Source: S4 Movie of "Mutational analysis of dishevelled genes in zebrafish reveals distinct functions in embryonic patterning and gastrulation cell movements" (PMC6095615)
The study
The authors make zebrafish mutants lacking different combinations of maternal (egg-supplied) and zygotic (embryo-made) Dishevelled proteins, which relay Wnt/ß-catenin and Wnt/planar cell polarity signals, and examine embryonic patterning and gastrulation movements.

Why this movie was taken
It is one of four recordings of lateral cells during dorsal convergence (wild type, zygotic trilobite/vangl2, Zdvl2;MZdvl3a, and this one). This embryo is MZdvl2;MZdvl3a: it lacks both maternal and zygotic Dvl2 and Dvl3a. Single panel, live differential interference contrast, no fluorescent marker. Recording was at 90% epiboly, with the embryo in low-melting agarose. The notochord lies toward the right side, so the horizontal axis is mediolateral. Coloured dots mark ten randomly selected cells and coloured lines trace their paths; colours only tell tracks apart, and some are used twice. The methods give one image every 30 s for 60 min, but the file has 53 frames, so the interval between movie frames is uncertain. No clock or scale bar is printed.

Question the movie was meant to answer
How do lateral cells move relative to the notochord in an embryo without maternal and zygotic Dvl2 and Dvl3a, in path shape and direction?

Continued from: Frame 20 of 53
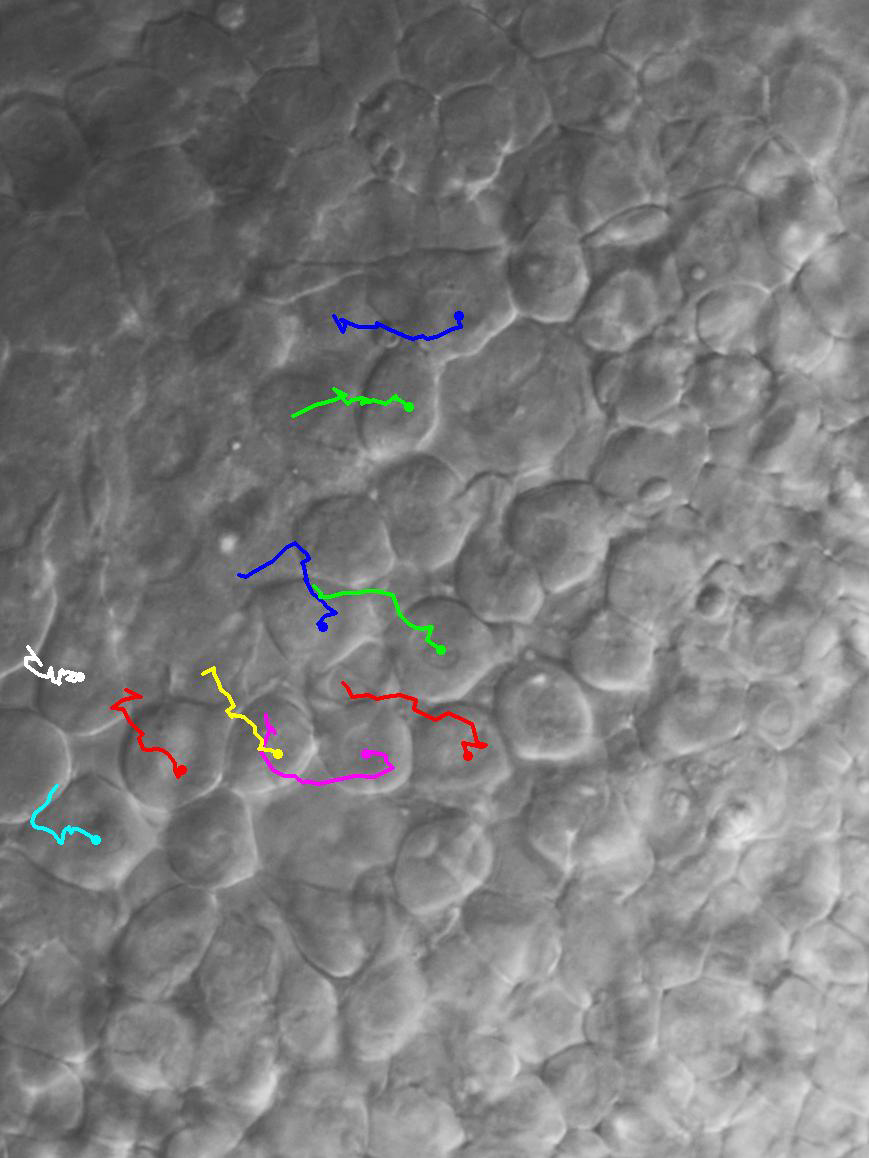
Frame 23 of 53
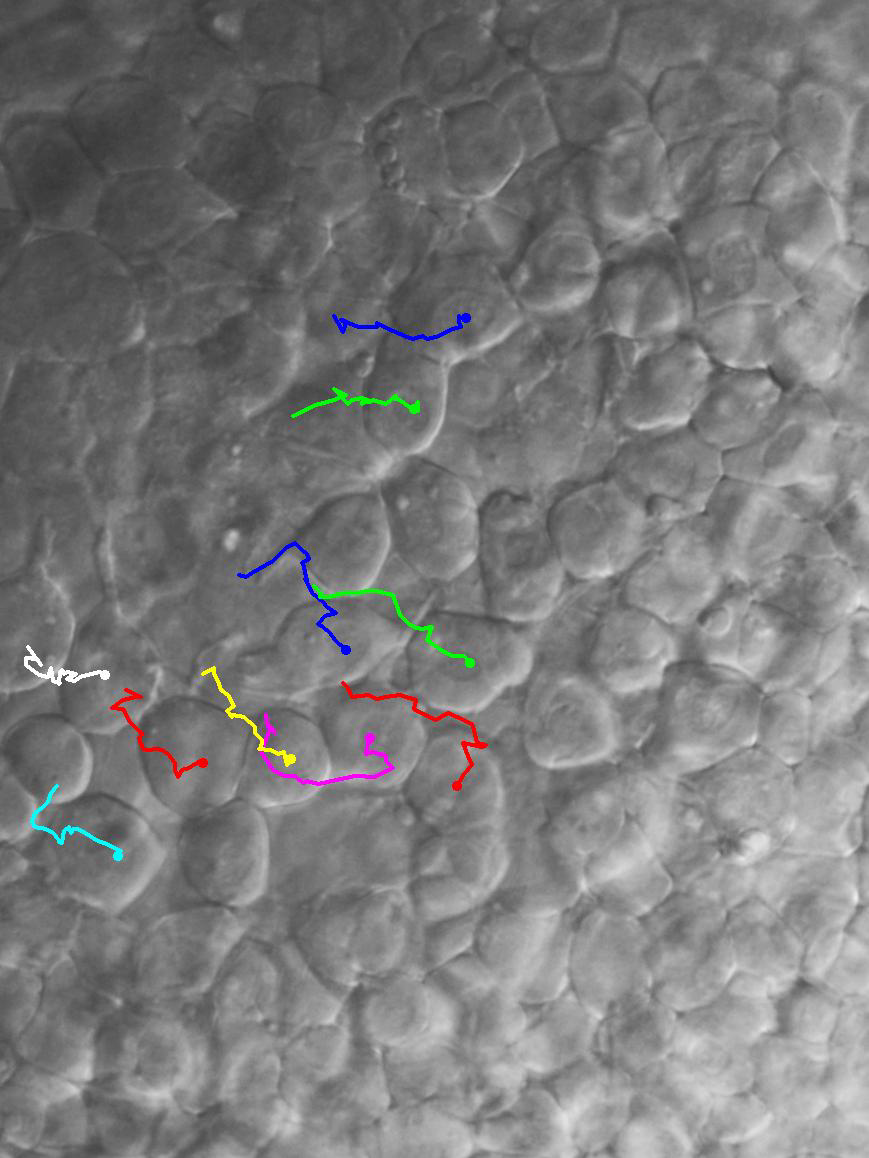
The loose group now splits in behaviour: two middle cells align and press toward the notochord, while the lowest medial pair breaks up. Both middle cells advance by about a quarter of a cell diameter. The more lateral one changes from round to spindle-shaped, tapering at its medial end, and the one ahead becomes a wedge that is broader mediolaterally. Without Dvl2 and Dvl3a, shape and travel can therefore still briefly agree.

An unmarked round cell just ahead moves almost as far, however, so tissue flow probably contributes. Three far lateral cells also advance by a similar amount.

In the lower pair, one cell stops retreating and moves mainly along the anteroposterior axis. Its leading neighbour goes the other way, elongating anteroposteriorly and losing more medial ground. Their separation fits unstable polarity or rearrangement around neighbours better than a common backward push.

The uppermost pair nearly stalls. The pale cell beside it loses its clear outline, which favours a focal-plane change over my suggestion of spreading.

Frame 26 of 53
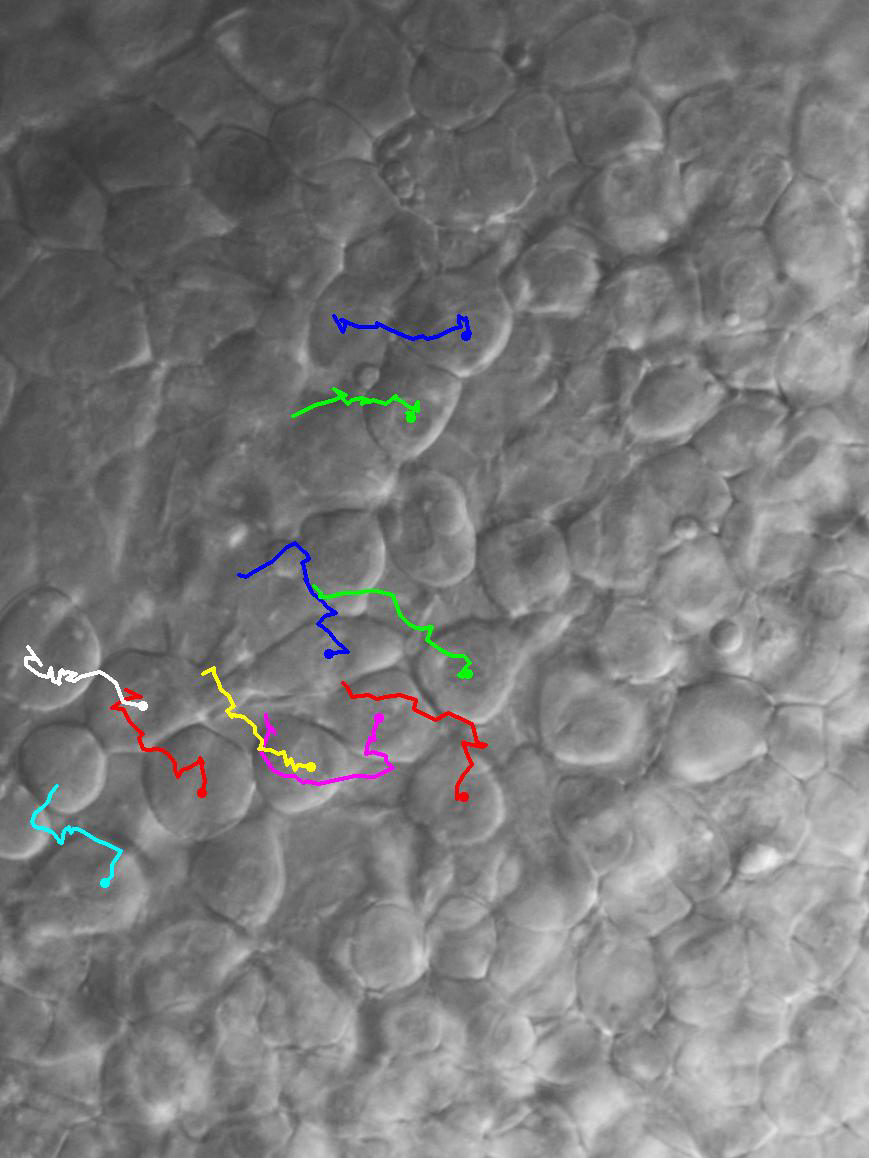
The leading cells lose ground relative to the tissue ahead of them, while the fastest step now comes from the far lateral side. The more medial of the two middle cells replaces its broad wedge front with what appears to be a long oblique process toward the notochord, yet its body gains nothing. Its spindle-shaped follower holds, then slips back in the last step while remaining elongated. Two unmarked cells ahead advance by about a fifth of a cell diameter, so backward tissue flow is a poor explanation. More likely, protrusion or elongation is not yielding traction without Dvl2 and Dvl3a.

The lowest leading cell rounds up and stops retreating. Behind it, another cell advances slightly and becomes mediolaterally oval, while its neighbour moves the opposite way along the anteroposterior axis from most marked cells.

Farthest lateral, one cell covers roughly half a cell diameter obliquely toward the midline, but the lowest lateral one backs away. Dorsal bias thus survives, without shared persistence.

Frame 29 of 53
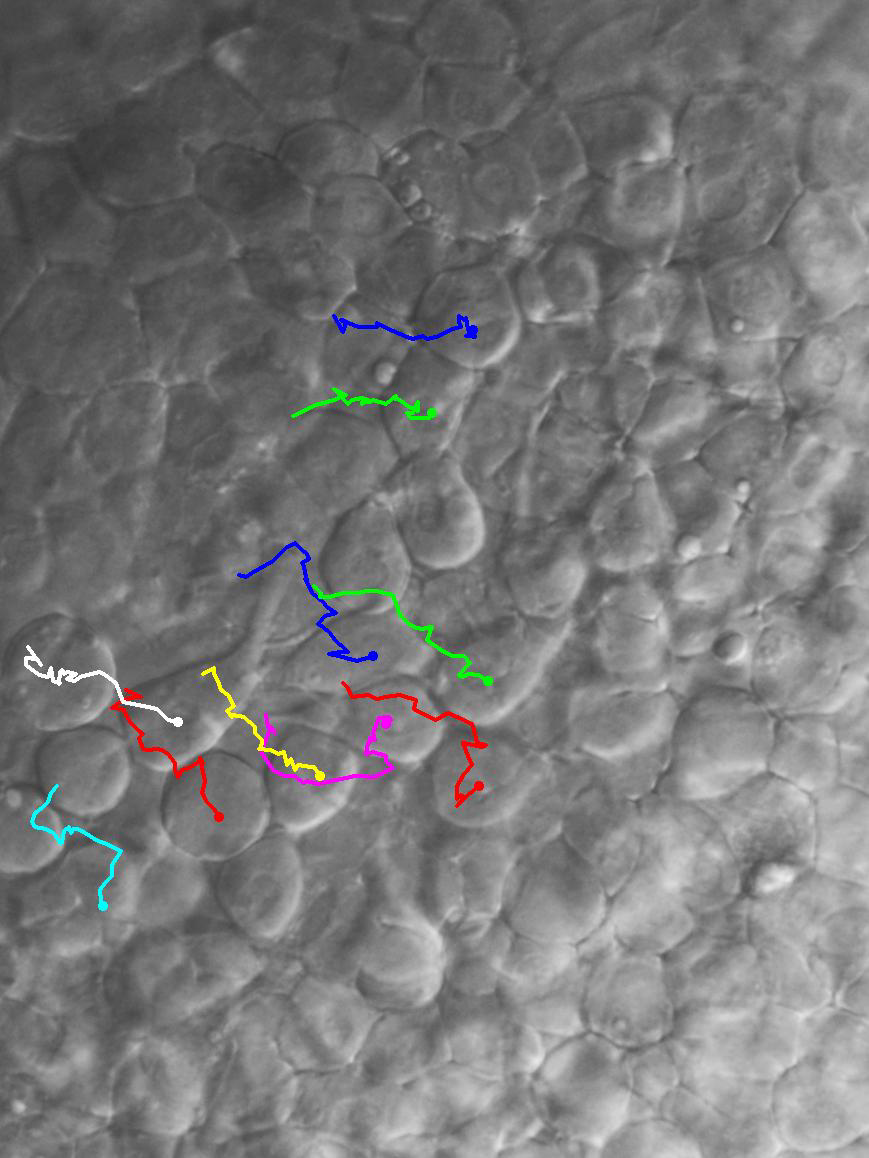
The middle pair regains traction and converges again, so the stall I linked to unproductive protrusion was a pause rather than a lasting failure. The more lateral of the two, still stretched mediolaterally, reverses its slip and advances steadily by nearly half a cell diameter. Its neighbour, which had extended the process, gains about a fifth of a diameter. Because the follower gains more, the two draw closer, which suggests active migration on top of any flow.

Tissue ahead is also moving: a round unmarked cell advances by about a third of a diameter and becomes a mediolateral wedge against a neighbour that shifts less, so crowding may be shaping it.

Dorsal bias persists farther out, unevenly. The farthest lateral cell continues obliquely toward the midline, while the lowest one slides only along the anteroposterior axis. Between them, one cell becomes a smooth, nearly perfect sphere as it drifts obliquely, possibly mitotic rounding. The lowest leading cell finally turns back toward the notochord. Without Dvl2 and Dvl3a, polarity probably recovers intermittently, giving net progress through bursts and detours.

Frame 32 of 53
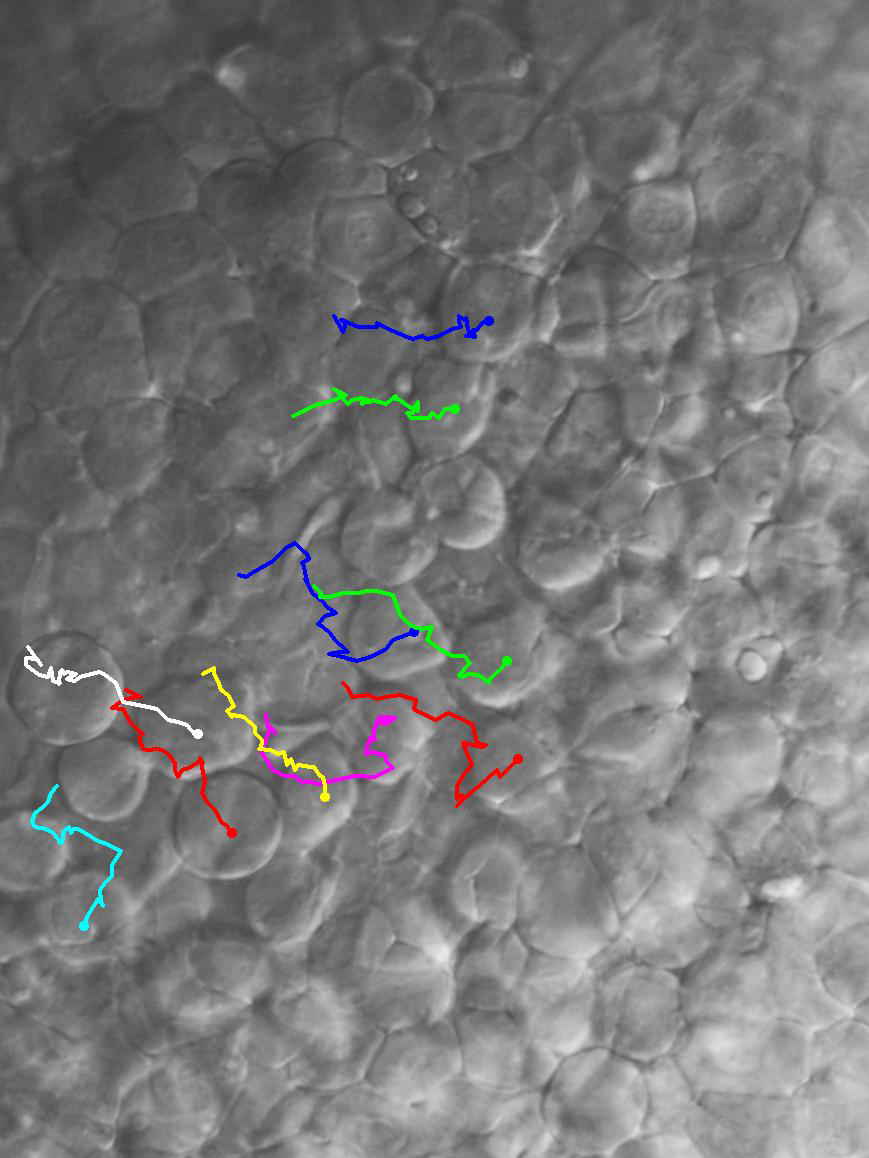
The cells nearer the notochord now converge in a fresh burst, while the lateral rear splits away along the other axis. The lowest leading cell gives the clearest case for active migration: after its long retreat it covers nearly half a cell diameter obliquely toward the midline and tapers medially against a wedge-shaped neighbour. The tissue just ahead moves much less, so flow is unlikely to carry it. The follower of the middle pair advances as far medially, yet shortens from a spindle to a rounder oval, so progress does not require a maintained elongated shape. Two unmarked cells beside it also move medially, so some of its gain may be shared. Higher up, the post-cytokinetic daughter joins the burst with about a quarter of a diameter.

Farther lateral, marked and unmarked cells shift together in the opposite anteroposterior direction, which suggests regional flow. One loses medial ground, and the marked cell just behind the lowest leading one makes no net gain. The smooth sphere shows no furrow, leaving mitotic rounding unconfirmed. Without Dvl2 and Dvl3a, dorsal runs can clearly restart after reversal, but not in concert.

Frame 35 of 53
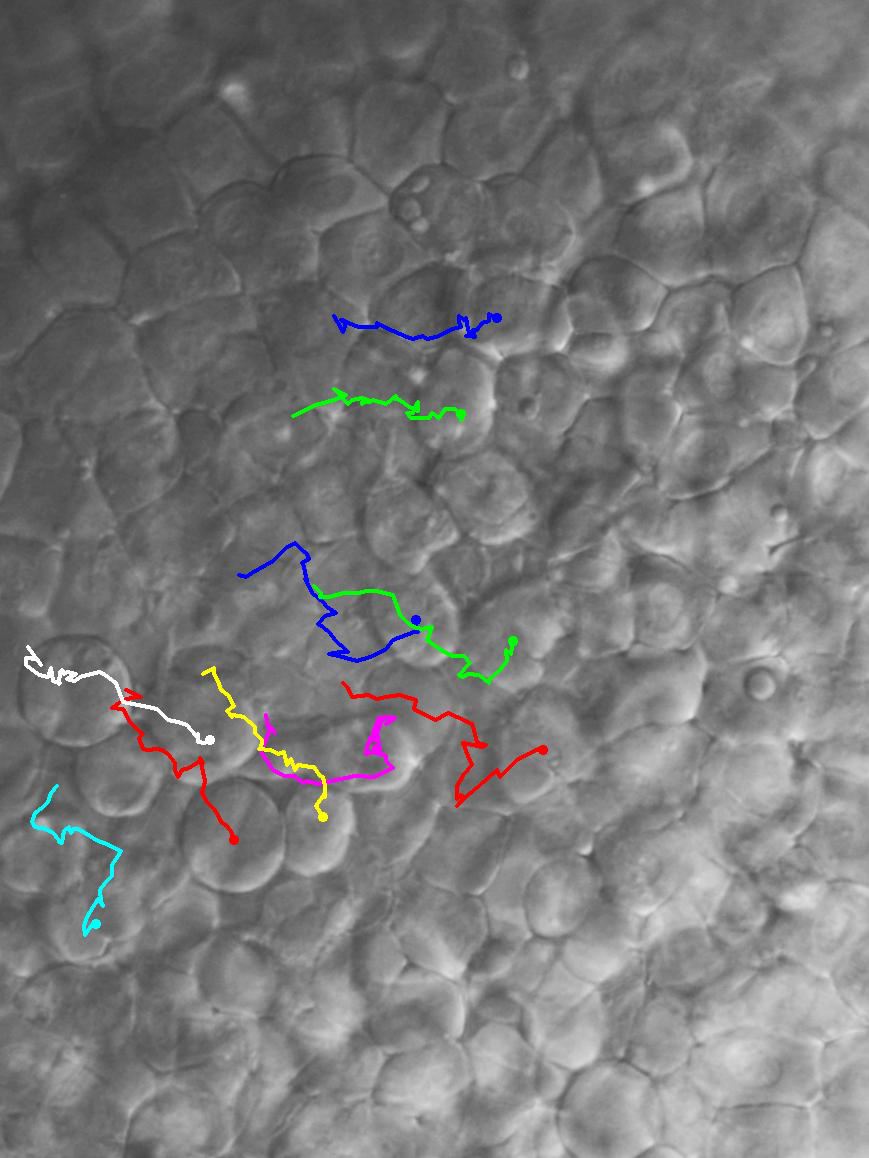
The burst of convergence is fading and cells on either side of it now turn along the other axis, so medial direction again lasts only briefly. The lowest leading cell keeps advancing by roughly a quarter of a cell diameter but halts in the final step, and its tapered medial front is replaced by a rounder outline against its wedge-shaped neighbour. That neighbour also shifts medially, and two unmarked cells above the middle pair move about as far as the leading cell, so active migration is less clear than before and local flow probably carries part of this run.

The middle pair gains almost nothing medially and drifts anteroposteriorly, while a marked cell behind slides the opposite way and settles, rounded, against the smooth sphere. These opposing movements argue against uniform embryo drift. The sphere still shows no furrow and barely moves. Farther out, the lowest lateral cell turns slightly toward the notochord. Without Dvl2 and Dvl3a, cells retain dorsal bias, but probably hold their polarity or traction only intermittently.

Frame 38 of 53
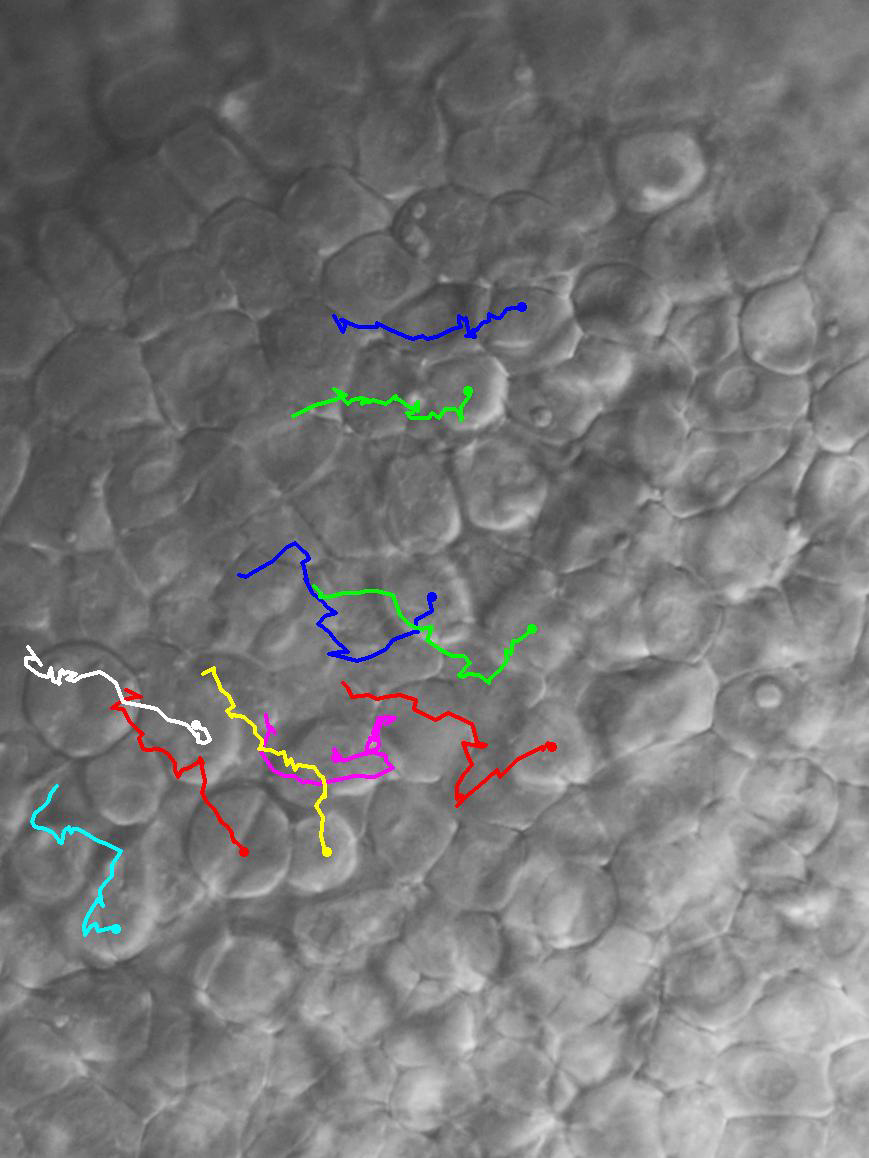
Dorsal progress now passes to the upper and middle pairs, while the lower cells stall, retreat or turn aside. The uppermost cell gains about a quarter of a cell diameter toward the notochord, and the middle pair a little less while angling along the anteroposterior axis. Unmarked cells around them shift slightly medially but the opposite way anteroposteriorly, so flow or drift does not explain these turns; independent motility or local rearrangement probably does.

The lowest leading cell gains no more than that shared shift, so its run has stalled. The marked cell behind it drops back by nearly half a diameter, mostly in one step, which may partly reflect re-marking within an elongated body. The farthest lateral cell also reverses, yet the lowest lateral one turns medially. The smooth sphere merely drifts with the tissue and shows no pinching. Without Dvl2 and Dvl3a, neighbours thus still move dorsally, but out of step.

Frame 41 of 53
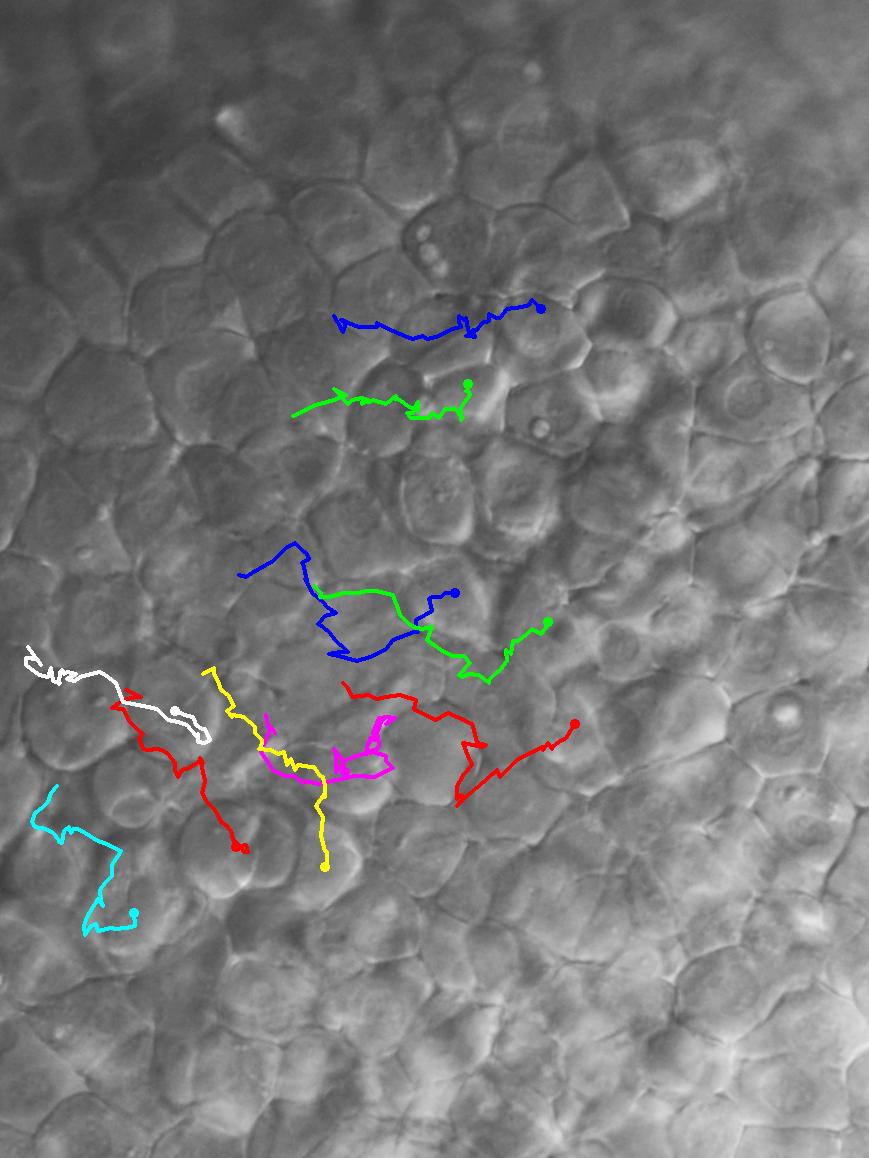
The lateral cells still converge unevenly, and the lateral rear is now diverging from the front. The middle pair and the uppermost cell each gain roughly a fifth of a cell diameter toward the notochord, but unmarked cells nearer the midline move medially almost as far, so shared flow may account for much of this.

The lowest leading cell restarts, mostly in the final step. Its medial gain is only slightly larger than that of its wedge-shaped neighbour, yet the two move opposite ways along the anteroposterior axis; it is probably crawling on its own, but obliquely rather than straight dorsally.

The farthest lateral cell steadily backs away, against the shared medial shift, while the lowest lateral one advances and then turns anteroposteriorly. The smooth sphere is now entering cytokinesis: a boundary crosses it and by the last frame its outline notches where that boundary meets the edge, so its earlier rounding was very probably mitotic. Without Dvl2 and Dvl3a, independent motility thus persists, but cells probably orient it poorly.

